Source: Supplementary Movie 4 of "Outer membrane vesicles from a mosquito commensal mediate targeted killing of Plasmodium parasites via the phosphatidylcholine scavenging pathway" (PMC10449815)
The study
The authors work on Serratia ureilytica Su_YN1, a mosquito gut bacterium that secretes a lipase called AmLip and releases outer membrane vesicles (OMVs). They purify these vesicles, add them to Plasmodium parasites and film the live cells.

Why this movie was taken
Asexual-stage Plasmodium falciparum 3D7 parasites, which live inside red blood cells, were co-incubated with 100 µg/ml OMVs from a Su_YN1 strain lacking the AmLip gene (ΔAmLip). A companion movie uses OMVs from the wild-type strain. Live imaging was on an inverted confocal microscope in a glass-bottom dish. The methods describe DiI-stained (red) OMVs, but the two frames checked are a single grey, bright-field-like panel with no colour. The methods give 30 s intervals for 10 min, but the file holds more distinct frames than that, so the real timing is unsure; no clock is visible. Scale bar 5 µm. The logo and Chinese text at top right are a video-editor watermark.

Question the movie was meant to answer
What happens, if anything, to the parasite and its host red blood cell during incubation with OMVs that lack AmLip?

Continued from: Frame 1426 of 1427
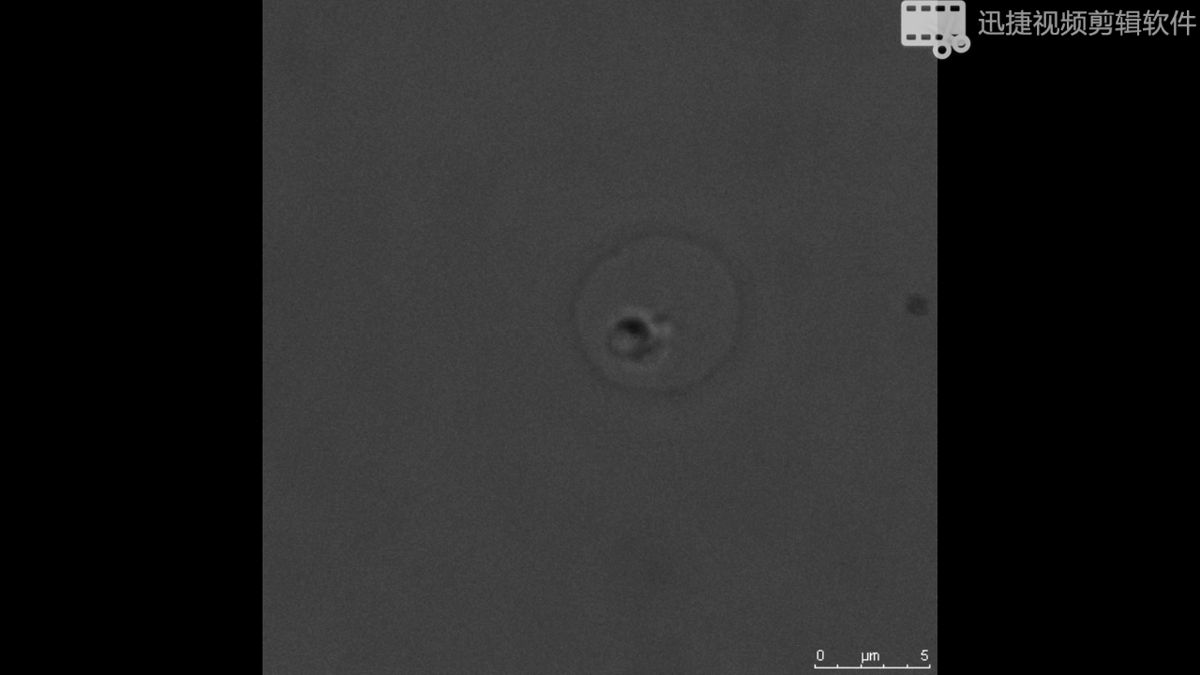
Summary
The parasite lives inside a red blood cell, enclosed by its own membrane, a vacuole membrane and the host membrane. OMVs can deliver bacterial cargo to membranes; these ones lack the lipase AmLip. Throughout the movie (frames 1–1426; real elapsed time uncertain), neither parasite nor host visibly ruptures. The host stays closed and round, about 7.4 µm wide at frame 1, 7.8 µm at frame 508 and 7.3–7.4 µm by frames 1228–1426. These changes accompany shifts in rim sharpness, so focus is the likeliest cause, though small volume changes remain possible. The parasite stays compact and off-centre. Its dark grains, probably haemozoin in the food vacuole, keep the same clustered arrangement and orientation beside a paler lobe whenever the focus is similar. Particles drift past, sometimes crossing the host, without leaving a gap or bleb. Individual OMVs cannot be resolved, so their contact or uptake is not shown.

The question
In this one cell, OMVs lacking AmLip cause no visible rupture, lasting shrinkage or beading of the host, and no visible breakdown of the parasite. Frames 1, 328, 868, 1228 and 1426 show the same closed host outline and compact parasite. The companion movie with wild-type OMVs looks very different: two hosts that also start smooth and clear lose roughly a third of their width, and their outlines turn into rings of about ten or more small beads. The parasites' dark bodies remain inside, so what is seen there is membrane shrinkage and beading, not a clean burst. The contrast supports AmLip being needed for that host-membrane response, directly or through other changes in the mutant's vesicles. It rests on one host here and two there, which differ in size at the start, and the real timing of both movies is uncertain. Vesicle delivery, parasite viability, small leaks and slower damage are not visible.

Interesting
First, the probable haemozoin grains never visibly tumble. In many living trophozoites, crystals move within the food vacuole. Stillness could mean tight packing, a later stage or a dying parasite. I am fairly sure of the stillness, but not its cause. Faster imaging with polarised light and a mitochondrial-potential dye, beside untreated parasites, would test it.

Second, the host interior matches the medium from the start, and so do the wild-type-treated hosts before they bead. The look is therefore not an effect of the mutant vesicles; it could be weak optical contrast or haemoglobin already lost during preparation. This matters because lysed red cell membranes can break up into vesicles by themselves in magnesium-free, low-salt medium (PMC4233320), so beading might partly reflect how a ghost responds. My confidence that these are ghosts is low. Haemoglobin absorption or quantitative phase imaging, with untreated infected neighbours, would distinguish these.

Third, the host's rim carries a small dark dot and, nearly opposite, a fainter smudge. Both keep their places from the first frame to the last, dimming and returning with focus. They are probably attached material or membrane folds, present from the first frame. They do not visibly multiply, unlike the beads in the companion movie. They also show that the host does not turn in the plane of view. I am confident they persist, but not what they are. Z-stacks with labelled OMVs and membrane would test this.

